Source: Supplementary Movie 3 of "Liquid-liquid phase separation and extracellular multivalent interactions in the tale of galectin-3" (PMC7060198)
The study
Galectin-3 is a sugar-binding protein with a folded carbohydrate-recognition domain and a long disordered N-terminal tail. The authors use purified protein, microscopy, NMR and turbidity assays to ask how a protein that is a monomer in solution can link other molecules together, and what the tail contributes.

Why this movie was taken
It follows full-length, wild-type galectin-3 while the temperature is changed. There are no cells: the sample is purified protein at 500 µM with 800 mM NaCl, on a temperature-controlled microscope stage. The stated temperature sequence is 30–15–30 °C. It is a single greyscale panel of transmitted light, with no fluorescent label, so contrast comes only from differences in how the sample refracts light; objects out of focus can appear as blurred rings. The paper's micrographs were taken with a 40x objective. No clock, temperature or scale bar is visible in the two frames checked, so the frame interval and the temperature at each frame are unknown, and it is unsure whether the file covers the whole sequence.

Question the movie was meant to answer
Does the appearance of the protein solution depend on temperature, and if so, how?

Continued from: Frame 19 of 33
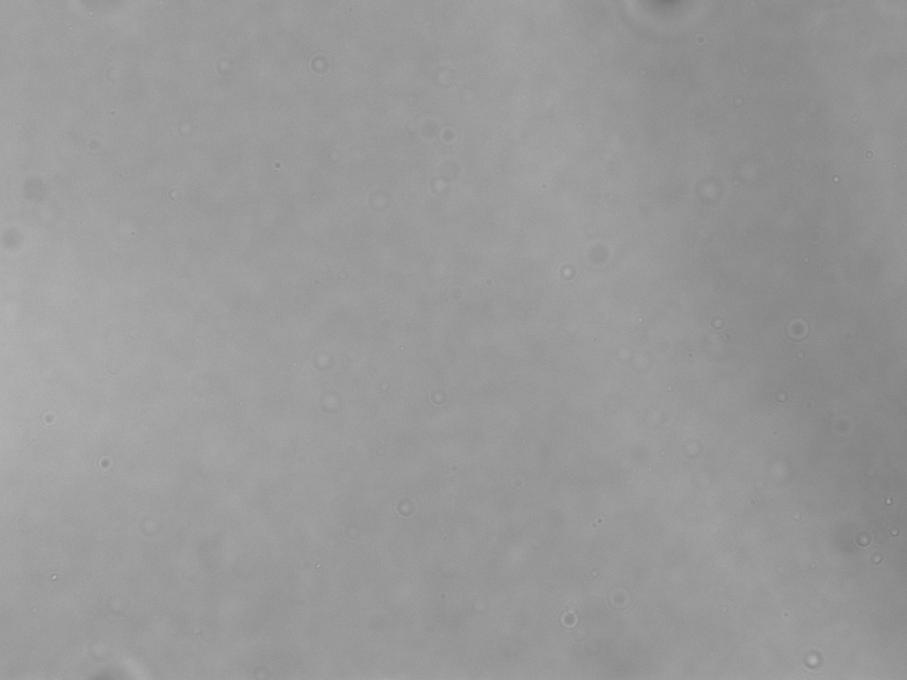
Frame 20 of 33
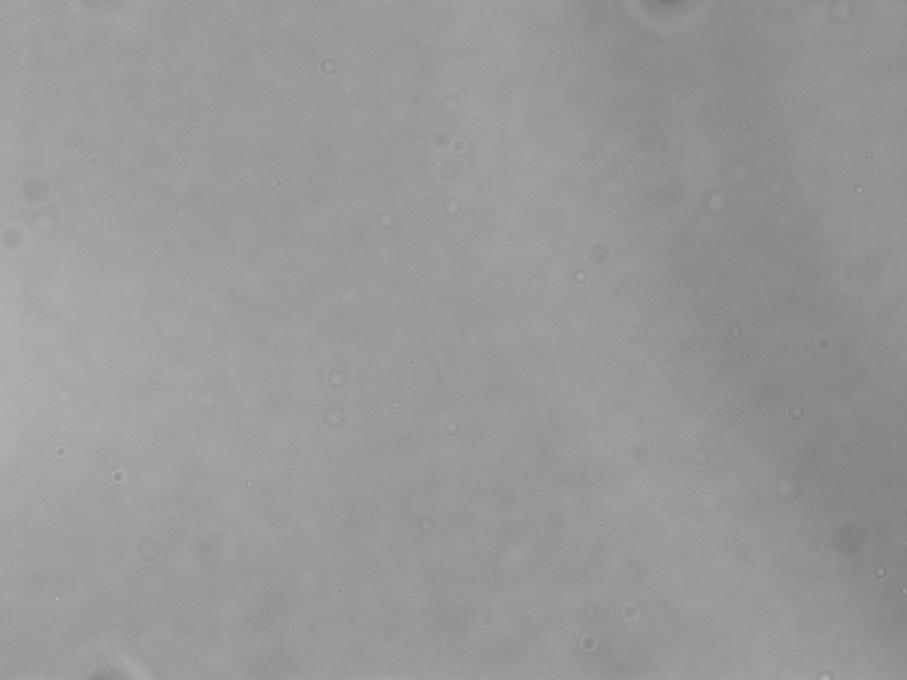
Galectin-3 is in the last stage of redissolving: most of the remaining small specks and faint rings have vanished since frame 19, while many of the broader bodies can still be matched after drifting. The remaining dense phase is therefore probably still losing protein, although the field is already nearly as empty as at frame 1. Little material is left, so the visible change per frame is now small.

The broad droplet that looked crisper on the shaded side now has a paler, narrower ring. This fits my reading that its earlier crispness was a depth effect, and the droplet itself may be shrinking, although defocus could also narrow the ring.

The broad, dark-cored ring still has not moved while its neighbours drift past, and a small ring near the field edge is also fixed. Both are probably optical marks or material on the glass. Some compact, drifting particles persist and could be the non-dissolving ones present at the start.

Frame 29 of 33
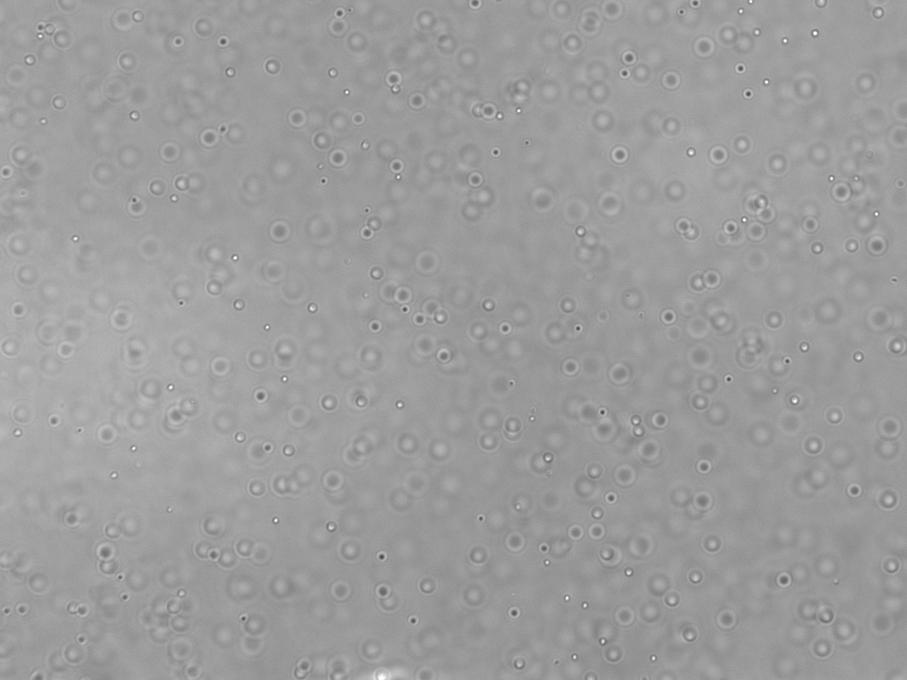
Galectin-3 has demixed again after a clear pause. Through frames 21–25 the protein stays dissolved, with about as few bodies as at frame 1. A slight rise is seen at frame 26; by frame 27 many faint, small bodies are scattered across the field, and by frame 29 they are numerous, round and strongly ringed, at many depths. They far outnumber the few survivors, so most probably nucleated afresh and then grew as the supersaturated solution fed them.

The likely trigger is a second temperature step in the same direction as the first. If warming drives assembly, as in the isolated tail, the droplets, the clear pause and these new droplets fit 30–15–30 °C, with the clear start as a cool state before it. If cooling drives it, this step lies beyond the stated sequence. The first fit is simpler, but no readout confirms it. The droplets are arranged differently from the first round, so this is not repeated footage: the dissolved protein has kept its ability to assemble, which argues further against irreversible aggregation.

The broad, dark-cored ring is still in place at frame 27, supporting an optical mark or material on the glass. Several bodies overlap, but their depths are unclear and I see no clear fusion.

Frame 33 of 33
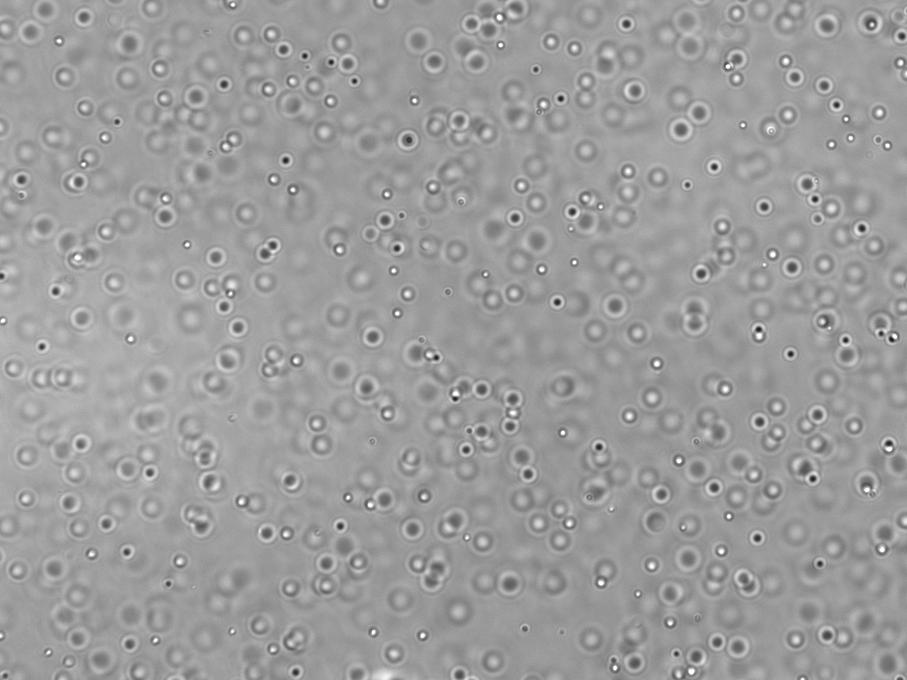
Galectin-3 continues its second round of demixing, and growth outweighs loss to the end of the file. Droplets were already widespread at frame 29. Their cores and rings then strengthen at each step to frame 33, for bright-cored and dark-cored droplets alike, so focus alone is an unlikely cause. The solution is probably still supersaturated and supplying protein to existing droplets; some faint bodies may also be new or newly visible. Each gain is smaller than the one before after frame 31, perhaps as dissolved protein nears saturation, but overall droplet contrast already slightly exceeds the first round's peak, so one cycle has not visibly cost the protein its ability to assemble.

Droplets drift past the fixed bright mark at the field edge, so liquid flow carries them. One overlapping pair changes alignment but keeps two cores, leaving fusion unproven.

The movie shows demixing, redissolving and demixing again. Ending in the demixed state fits a sequence that ends at 30 °C, which, with the isolated tail's behaviour, makes assembly on warming the more likely reading. No frame carries a temperature, so this is an inference. The second round's reversal is not shown, and the tail's role cannot be judged without a tail mutant.

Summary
Galectin-3 binds sugars through a folded domain and carries a long disordered tail. No glycan is listed here, so assembly must come from protein–protein contacts. High salt screens charge repulsion and probably strengthens hydrophobic contacts. With no clock, frame numbers are the only times.

The protein was almost fully dissolved at frames 1–2, with the first extra faint bodies at frame 3. From frame 4 it demixed, as round dense bodies appeared throughout the liquid, multiplied and then gained contrast to a brief peak at frames 10–11, probably by taking up dissolved protein. Fading began at frame 12, was about a quarter by frame 13 and ran across the field until few bodies remained at frames 19–20. The solution stayed clear through frame 25. New bodies were rising at frames 26–27, about 24 frames after the first onset, and by frame 33 their contrast slightly exceeded the first peak.

Slow flow carried the bodies past each other, and I saw no clear fusion. Round outlines and reversibility favour liquid droplets, but do not prove fluidity.

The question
The movie answers this partly. The solution's appearance clearly changes and reverses: clear at frame 1, full of droplets at frames 10 and 11, nearly clear from frame 19 to frame 25, and full again at frame 33. If these changes follow the stage, appearance depends on temperature.

The direction is not recorded, and two readings fit part of 30–15–30 °C. If warming drives demixing, the last three states (droplets, clear, droplets) match the sequence and its 30 °C ending, with the clear start as an earlier cool state. If cooling drives it, the first three states match and the final demixing is an unlisted extra cooling. Warming is more likely: the companion movie's legend says the isolated tail condenses at 35 °C and dissolves at 15 °C, and a charge-depleted tail shows lower-critical-temperature behaviour (PMC11538691). That would point to the hydrophobic effect rather than enthalpy. Full-length protein could still differ. The movie gives no transition temperature and cannot show the tail's role.

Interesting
1. Droplets that seemed attached probably were not. An edge doublet and a mid-field cluster kept separate cores through frame 13, but matching droplets lie apart by frame 14. Overlap at different depths, in liquid moving at different speeds, explains this without slow fusion. Confidence is moderate, because identities are matched across coarse steps. Confocal imaging of labelled protein, optical-tweezer fusion and photobleaching recovery would test fluidity.

2. Dissolution is uneven: several broad bodies outlast most neighbours (frames 17–20). Larger droplets may simply empty later, or some may have matured into a slower-dissolving state. I am fairly sure of the uneven loss, but not of its cause; one broad ring does not count, since it is already present at frame 1. Varying the time spent demixed and measuring true droplet size during dissolution would separate these.

3. The second round is a fresh one, not repeated footage: its droplets are arranged differently from the first. Assembly competence survives a cycle, with no obvious memory of position, although flow would erase positions. Repeated, temperature-logged cycles with filtered and unfiltered protein would test whether residual particles seed droplets and would settle which direction of temperature change drives assembly.

